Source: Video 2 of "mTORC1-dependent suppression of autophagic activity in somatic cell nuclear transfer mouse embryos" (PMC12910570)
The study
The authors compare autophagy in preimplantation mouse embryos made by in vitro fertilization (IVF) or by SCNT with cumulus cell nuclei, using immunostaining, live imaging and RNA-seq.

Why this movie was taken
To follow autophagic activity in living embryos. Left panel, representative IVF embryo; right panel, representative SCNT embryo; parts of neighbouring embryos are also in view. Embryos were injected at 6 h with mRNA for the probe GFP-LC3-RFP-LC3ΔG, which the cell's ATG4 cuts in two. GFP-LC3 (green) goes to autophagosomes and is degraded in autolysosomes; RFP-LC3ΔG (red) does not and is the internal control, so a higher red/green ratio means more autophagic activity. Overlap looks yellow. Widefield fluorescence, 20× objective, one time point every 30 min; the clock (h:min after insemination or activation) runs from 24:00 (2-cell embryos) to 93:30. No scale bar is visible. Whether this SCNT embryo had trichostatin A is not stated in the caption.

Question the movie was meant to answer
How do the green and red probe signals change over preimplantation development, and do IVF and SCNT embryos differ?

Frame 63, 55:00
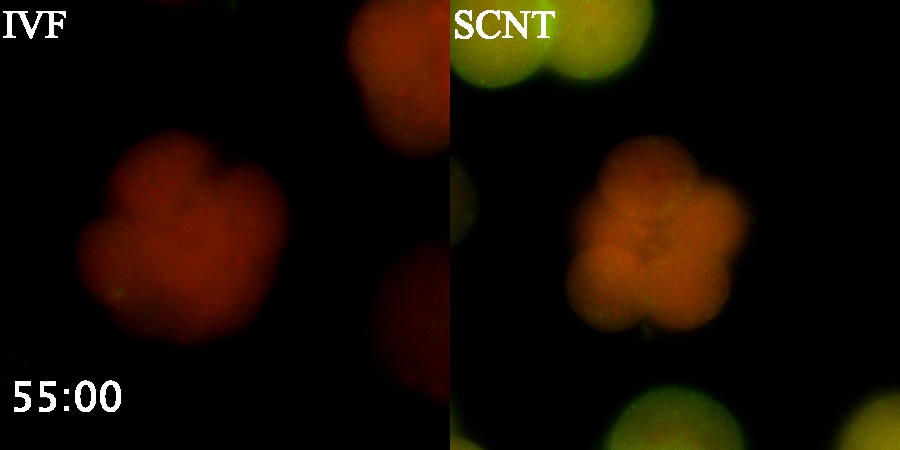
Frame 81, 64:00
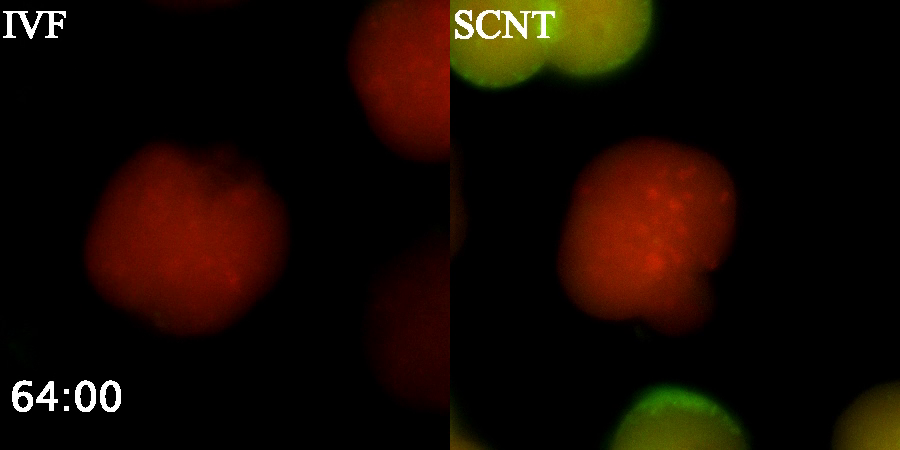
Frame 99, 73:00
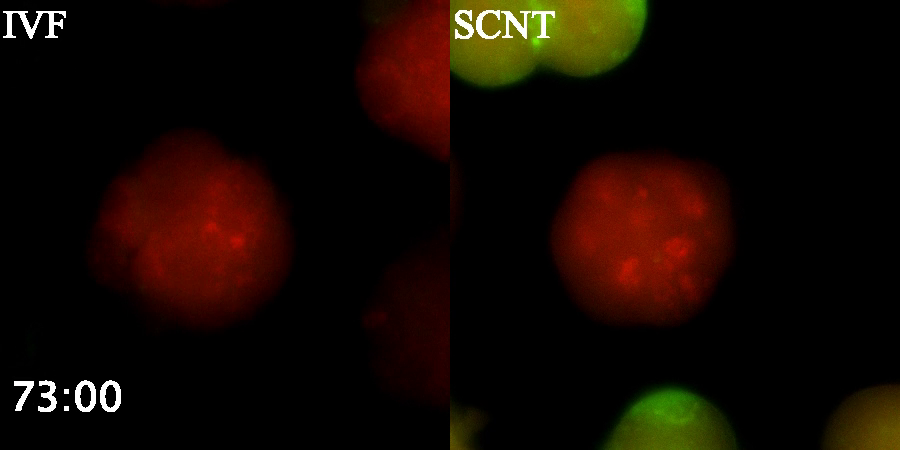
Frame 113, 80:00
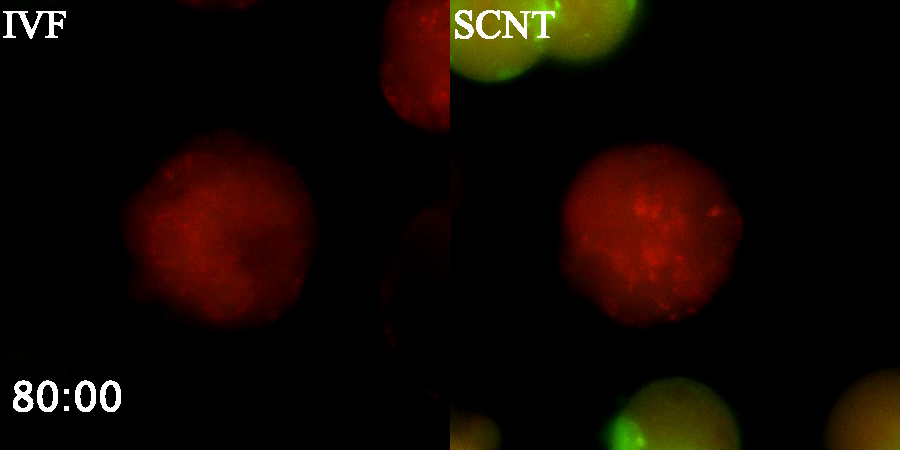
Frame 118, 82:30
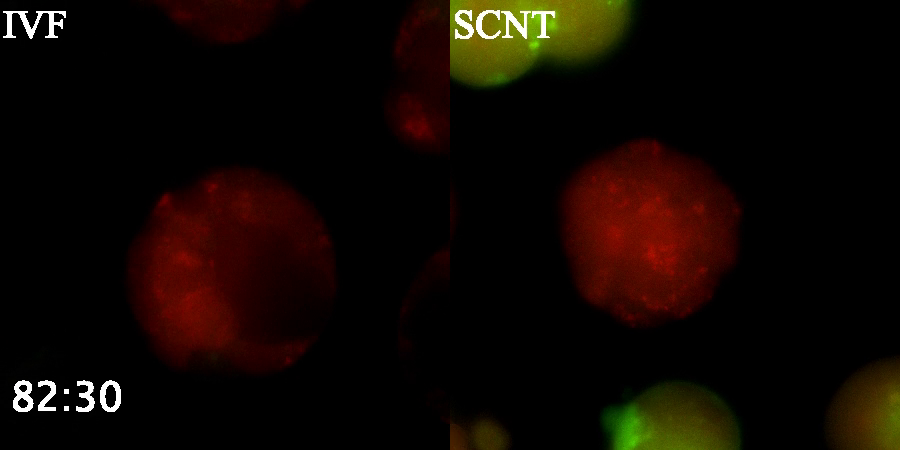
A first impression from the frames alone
RFP-rich, GFP-poor puncta appear, coarsen into partly ring-like clusters, then break up. Frames: many small RFP-rich puncta emerge from about 58:00-59:30 in the SCNT embryo, become fewer and larger with some ring-like forms by 73:00, then turn irregular and scattered. The IVF embryo shows weaker streaks and spots from about 64:00-67:00. Established: RFP-LC3ΔG cannot be lipidated, so it should stay diffuse. Inference: the puncta could be lysosomes holding acid- and protease-resistant RFP after bulk uptake, which would mean the internal control itself enters lysosomes, or they could be aggregates.

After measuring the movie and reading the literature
Red reference signal gathers into spots in embryos
In all six developing mouse embryos that could be checked (one cloned, five fertilized), the red half of an autophagy probe, meant to stay evenly spread as a fixed reference, gathers into spots between the 8-cell and early blastocyst stages, possibly because some of it is swallowed into lysosomes and survives there, which was not tested.

The probe is cut in two: GFP-LC3 travels to autophagosomes and is destroyed, while RFP-LC3ΔG cannot be attached to membranes and should stay in the cytosol. What is missing must come first: no lysosomal marker, inhibitor, autophagy mutant or uninjected embryo is available at the stages concerned, so what the red spots are remains untested.

The spots are real. In the SCNT embryo red is smooth until about 54 h, compact spots emerge at 58-62 h and are obvious by 67 h. Contrast rises from 0.07-0.10 to 0.22 at 67.5 h, without saturation or repeated frames. Red spots occur in six of six developing embryos: the one SCNT embryo, an IVF embryo and its neighbour, and three of three IVF embryos in Video 1, weakly at 66-72 h and clearly at 76-84 h with cavities excluded. They are not peculiar to cloning. The apparent weakness in IVF may be focus, since modest blur removes a gap of that size. Coarsening, rings and break-up are not established: the embryo turns and the optics are too coarse.

Colour is mixed evidence. SCNT spots are about twice as enriched in red as in green at 66-74 h, but IVF spots begin two-coloured and become red-rich only at 66-78 h. SCNT neighbours that kept their green are also mixed: one is nearly spot-free throughout with equally bright red, one until 86 h, and the third develops texture equal in both colours. This weakens bleaching and simple protein abundance as causes, but those embryos do not develop, so autophagy and development cannot be separated.

My best reading, at about 60%, is that some RFP enters lysosomes by bulk autophagy and survives there. mRFP is known to resist lysosomal digestion, and a cytosolic reporter is carried to lysosomes in HeLa cells (PMC9385206); embryo lysosomes acidify further after the morula stage (PMC11913445), and Lamp1 mRNA rises by the 8-cell stage (Fig. 1D). LC3-containing aggregates are the main rival, at about 22%. One fact fits poorly: the SCNT class has lower measured flux, yet its embryo shows spots earlier.

The paper pictures the spots in Fig. 2A without comment and its supplement draws red as staying outside autophagosomes. Its 48 h comparison precedes the spots. Any effect on later ratios was not measured. This is a modest caveat and a new case of a known kind; the original probe paper could not be opened and may already note it. LAMP1 staining of injected morulae, with an autophagy-deficient control, would decide.

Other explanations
(1) LC3-containing aggregates or p62-type bodies: about 22%. For: LC3ΔG keeps receptor binding (established knowledge); early IVF spots and the bottom SCNT neighbour's texture contain both colours equally; coarse lumps. Against: SCNT spots relatively green-poor at 62-78 h; a neighbour with equally bright red is nearly spot-free. Aggregates delivered to lysosomes would combine both readings.
(2) Autofluorescence of lysosomes or lipofuscin-like material: about 8%. For: rises late; no uninjected morula was shown. Against: uninjected 4-cell embryos dark (Fig. 5A); one similarly illuminated neighbour nearly spot-free to 93 h. That neighbour is not developing, so a stage-dependent autofluorescence is not excluded.
(3) Optical texture (overlapping cells, excluded organelles, cavitation, focus): about 8% for compact spots; likely explains much of the coarsening, break-up and IVF/SCNT difference. Against for the spots: cavity-excluded counts still rise in 3 of 3 embryos, and added blur reduces rather than creates contrast.
(4) Scaling, saturation, repeated frames: about 2%; tested and not found.
A cloning-specific defect is not supported: 5 of 5 developing IVF embryos also show spots.

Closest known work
PMC9385206 (opened, passages plus one long section; nearest): mRFP resists lysosomal digestion and accumulates there; cytosolic Halo-GFP reaches lysosomes by FIP200-dependent bulk autophagy. It nevertheless describes the RFP released from GFP-LC3-RFP as cytosolic. Differs: HeLa cells, starvation, Halo tag. What is left as new: the timing and recurrence of red spots from the RFP-LC3ΔG reference in mouse preimplantation embryos, which the source paper pictures without comment; lysosomal identity is not shown.
PMC11271720 (opened, passages): worm GFP::LGG-1::mKate2; two-colour puncta attributed to uncleaved aggregates; advises against puncta counts. Supports the aggregate rival.
PMC11913445 (opened, passages): ELYSA; embryo lysosomal acidification enhanced after the morula stage; no RFP-LC3ΔG spots in the passages read.
PMC10229589 (opened, passages): LAMP1 vesicles move basally at the 16-cell stage; background only.
PMC11864692 (opened, passages): embryo-method review; says RFP-LC3ΔG remains in the cytosol.
Not opened because not retrieved: Kaizuka et al. 2016 (probe paper, used in embryos) and Katayama et al. 2008 (RFP resistance); Kaizuka may already show or discuss this.

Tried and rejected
Against the reading and kept: bottom SCNT neighbour gains two-colour red texture, bottom-right neighbour gains spots after 86.5 h, so clean absence throughout is 1 of 3; IVF spots are two-coloured at 54-62 h and colours converge after 82 h; 3-4 px blur is enough to erase the IVF/SCNT gap; cluster number does not fall steadily. Neighbours are cut by the frame edge and small.
Video 1 with the cavity included could be inflated by cavity edges and showed little before 78 h; replaced by cavity-excluded, per-embryo baselines.
Rejected: first neighbour values contaminated by the 'SCNT' label; pixelwise red-green correlation as colocalisation; green-peak counts after about 75 h (noise); IVF neighbour after 80 h (leaves the frame). Rings and single mergers could not be tested.

